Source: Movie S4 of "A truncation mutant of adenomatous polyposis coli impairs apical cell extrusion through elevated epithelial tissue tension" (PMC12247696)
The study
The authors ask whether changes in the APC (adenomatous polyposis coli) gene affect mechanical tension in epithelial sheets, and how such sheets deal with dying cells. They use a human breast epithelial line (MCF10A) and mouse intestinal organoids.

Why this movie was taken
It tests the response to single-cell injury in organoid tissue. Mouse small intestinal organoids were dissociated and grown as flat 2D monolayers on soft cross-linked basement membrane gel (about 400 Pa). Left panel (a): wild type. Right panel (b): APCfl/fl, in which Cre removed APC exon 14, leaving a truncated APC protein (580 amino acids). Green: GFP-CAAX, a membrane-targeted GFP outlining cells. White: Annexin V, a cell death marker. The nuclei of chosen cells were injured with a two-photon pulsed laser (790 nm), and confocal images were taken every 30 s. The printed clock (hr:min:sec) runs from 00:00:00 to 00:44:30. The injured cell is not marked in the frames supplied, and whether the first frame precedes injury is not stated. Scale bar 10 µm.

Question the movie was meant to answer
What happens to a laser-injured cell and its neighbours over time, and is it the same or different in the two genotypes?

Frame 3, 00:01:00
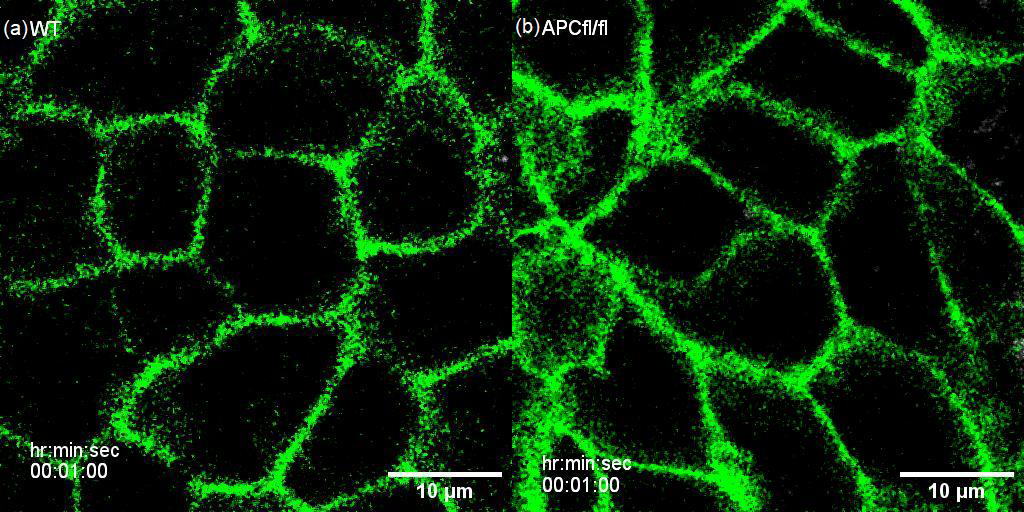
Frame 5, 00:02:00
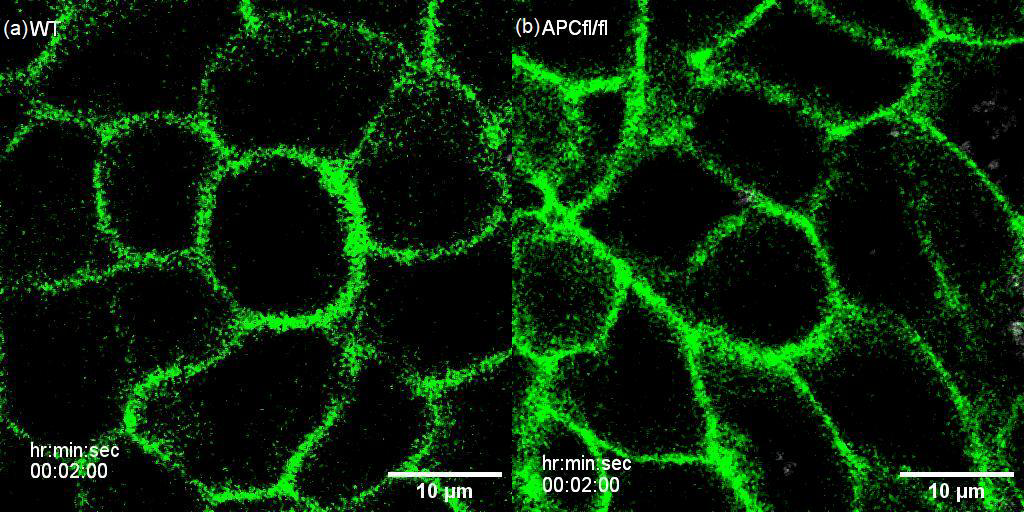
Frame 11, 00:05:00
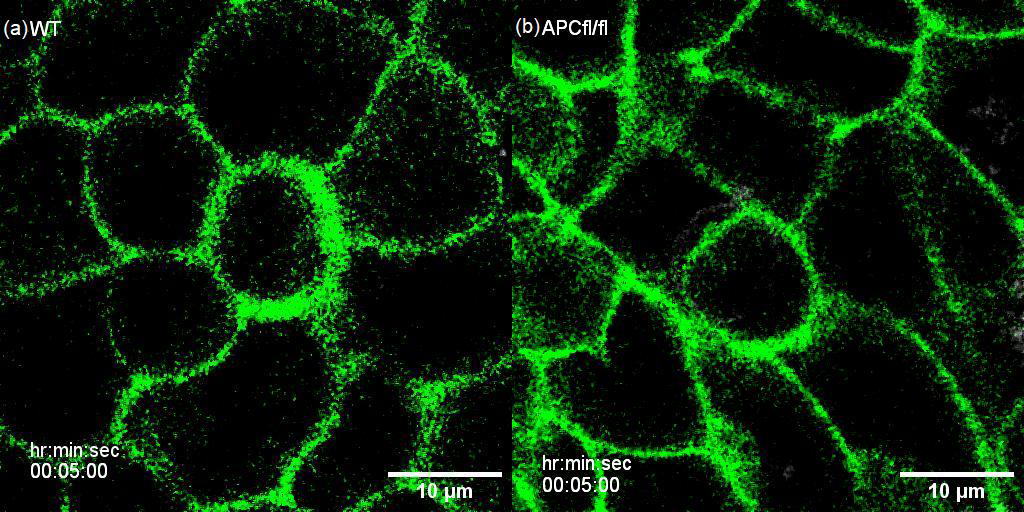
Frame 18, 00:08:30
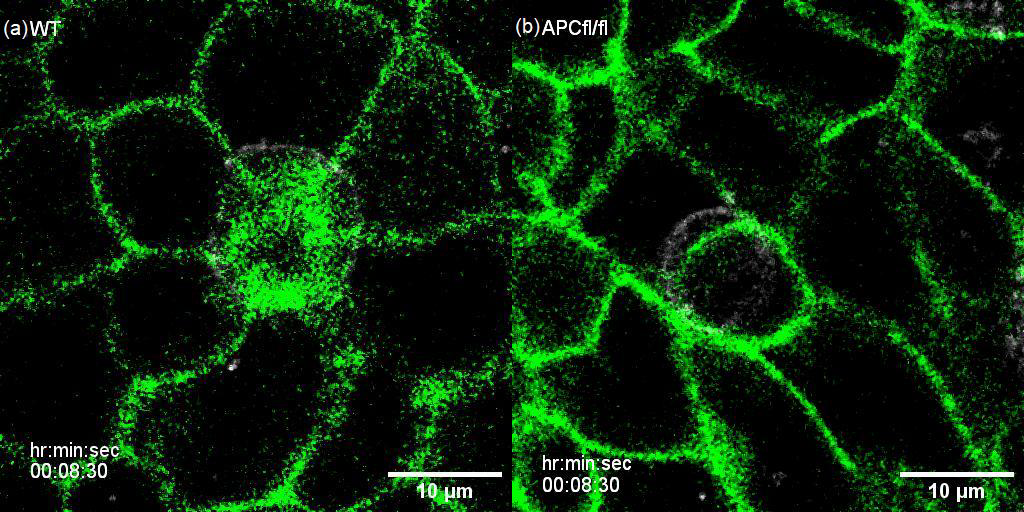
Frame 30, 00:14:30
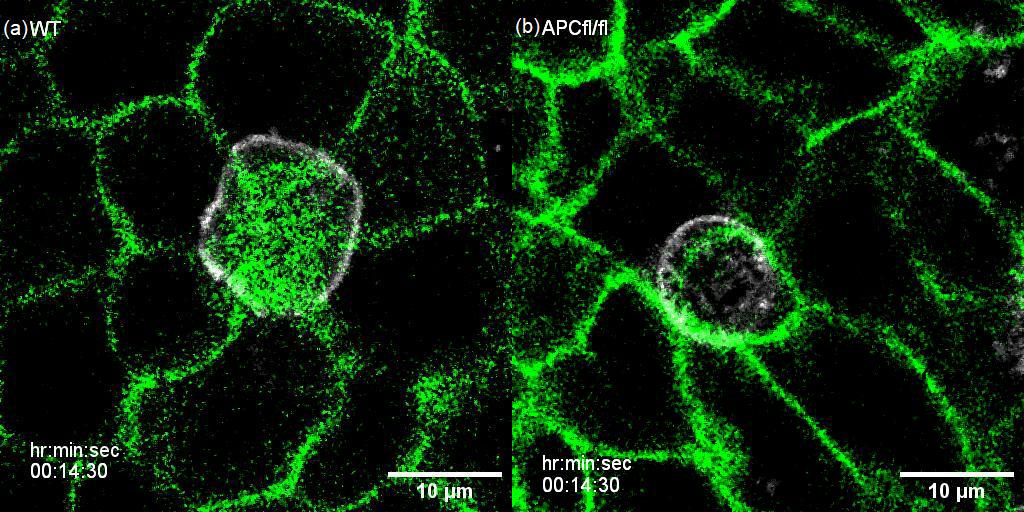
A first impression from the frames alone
The Annexin V ring retraces the cell's outline from before constriction, so neighbours may undercut the body rather than shrink it. Seen: the nearly complete Annexin V ring at 00:14:30 has almost the same width, height and position as the swollen GFP-CAAX outline at 00:02:00, although the GFP-poor opening has meanwhile closed. The notes call the ring a 14 µm body but do not compare it with the earlier outline. Inference: at one level the dying cell may keep its full footprint while neighbour membranes slide inward beneath it, with both levels falling in one optical section. The early 'constriction' would then be neighbour advance more than shrinkage of the dying cell. This differs from a purse-string that narrows the whole cell. The body could also have narrowed and spread again, but no narrow Annexin V outline is seen in between.

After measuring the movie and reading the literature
Neighbours close beneath a still broad dying cell
In one laser-killed cell in a sheet of normal mouse gut cells, the dying body ends up almost as wide as it was at two minutes while its neighbours close the gap beneath it, which the paper already shows in side view and uses as its definition of extrusion.

The test that would settle the strict claim, that the dying cell never narrows, cannot be run here: nothing specifically marks that cell's surface between about 02:30 and 06:30, and there are no timed z-stacks. The only proxy, the outer edge of the GFP border, went partly against it. Between 02:00 and 07:30 its enclosed area fell by 21-34% and its width by 2.6-4.1 µm, depending on threshold. That edge includes neighbour membrane, so this does not prove narrowing, but it leaves it open.

The static observation holds in the 1 of 1 wild-type organoid cell filmed. The GFP ridge enclosed 163 µm2 at 02:00 and the Annexin V ring 155 µm2 at 14:30, with similar width and height. Registered outlines differ by 0.6 µm on average and by 1.3 µm at most at that time, up to 1.8 µm at other times, so the first reader's 1 µm limit is exceeded locally. The ring fits the contracted ridge of 05:00-06:30 clearly worse (1.1-2.1 µm), but fits the outlines at 00:00 and 03:30 nearly as well as that at 02:00. The comparison therefore shows a broad body, not an exact retracing. The GFP-poor opening meanwhile fell from 128 to 19 µm2 by 07:30, and the ring was already 150 µm2 when first traceable at 08:00.

That neighbours close underneath is well supported, mainly by the paper. Its side view of this cell at 25 minutes shows Annexin V walls above a GFP-filled base, while the APCfl/fl base is empty. The authors describe neighbours extending into a sealing rosette and score extrusion by closure underneath the Annexin V-positive cell. The reader rediscovered the study's criterion from a flat view.

Whether closure is by crawling or by a basal contractile ring is untested, because neither actin nor myosin is labelled; a ring at the base could also close beneath a wide body.

In Movie S3, neighbour junctions meet across a broad Annexin V body in 2 of 2 MCF10A cells measured, wild type and APC-KO, but the starting outline is retained in 0 of 2: one spreads well beyond it and one shrinks. The APCfl/fl organoid cell has a smaller, offset ring and no closure.

The nearest other paper opened, PMC7810754, shows in MDCK sheets, with z-resolved areas, that neighbours seal the base before the apico-lateral area shrinks. The finding is real but ordinary extrusion, already in the source paper; only a one-cell outline comparison is added.

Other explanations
1. The upper body narrowed somewhat and then re-widened or bulged above the layer. For: the outer GFP edge shrinks by 21-34% in area by frame 16; the top arc moves out about 0.6-0.7 µm after drift; the body later blebs; MCF10A cells change size. Against: the ring is already 150 µm2 when first traceable, and the outer edge shrinks far less than the ridge (64%) or opening (85%). About 45%.
2. A basal contractile ring, rather than crawling, does the closing. Not testable: no actin or myosin label. A basal ring can close beneath a wide body, so the reader's contrast with a purse-string is only partly apt. About 40-50% that contractility contributes; compatible with the best explanation.
3. The ring is neighbour membrane or debris. Against: it is continuous, brightens, and forms upright walls in side view. About 5%.
4. Focus or registration error makes the match. Field shifts are about 0.4-0.7 µm, too small to turn the contracted outline into the early one; focus drift cannot be excluded but does not explain the side view. About 5%.

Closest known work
PMC12247696 (source; passages and figures opened): the same cell and the same closure-underneath conclusion; lacks the outline-to-ring comparison.
PMC7810754 (nearest other paper; passages opened): laser-induced apoptotic extrusion in MDCK. Neighbour lamellipodia seal the basal plane beneath the dying cell within 30 min, before the apico-lateral area shrinks, together with a discontinuous purse-string. Same: the base closes before the top narrows. Differs: cell line, actin label, z-resolved areas, Rac inhibition. 
Left as new: only a one-cell outline comparison in an organoid monolayer.
PMC11342180 (seen in search, not opened): single-cell laser damage protocol in mouse colon organoids.

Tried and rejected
First contour tracing had its centre too low and cut the top of the cell; redone in a check. Direct whole-frame registration to frame 5 fell to correlations near 0.5 because the tissue deforms, so keyframe chains with two masks were used. My first reading that the outer GFP edge stays near 14 µm was wrong: fixed thresholds show it narrowing. Annexin V traces of the APCfl/fl ring were cut off by the radius limit and are not used as numbers. The late watershed outline of the MCF10A KO cell (70 µm2) is unreliable because junctions cross the cell. Early Annexin V segments other than the top arc were too weak.

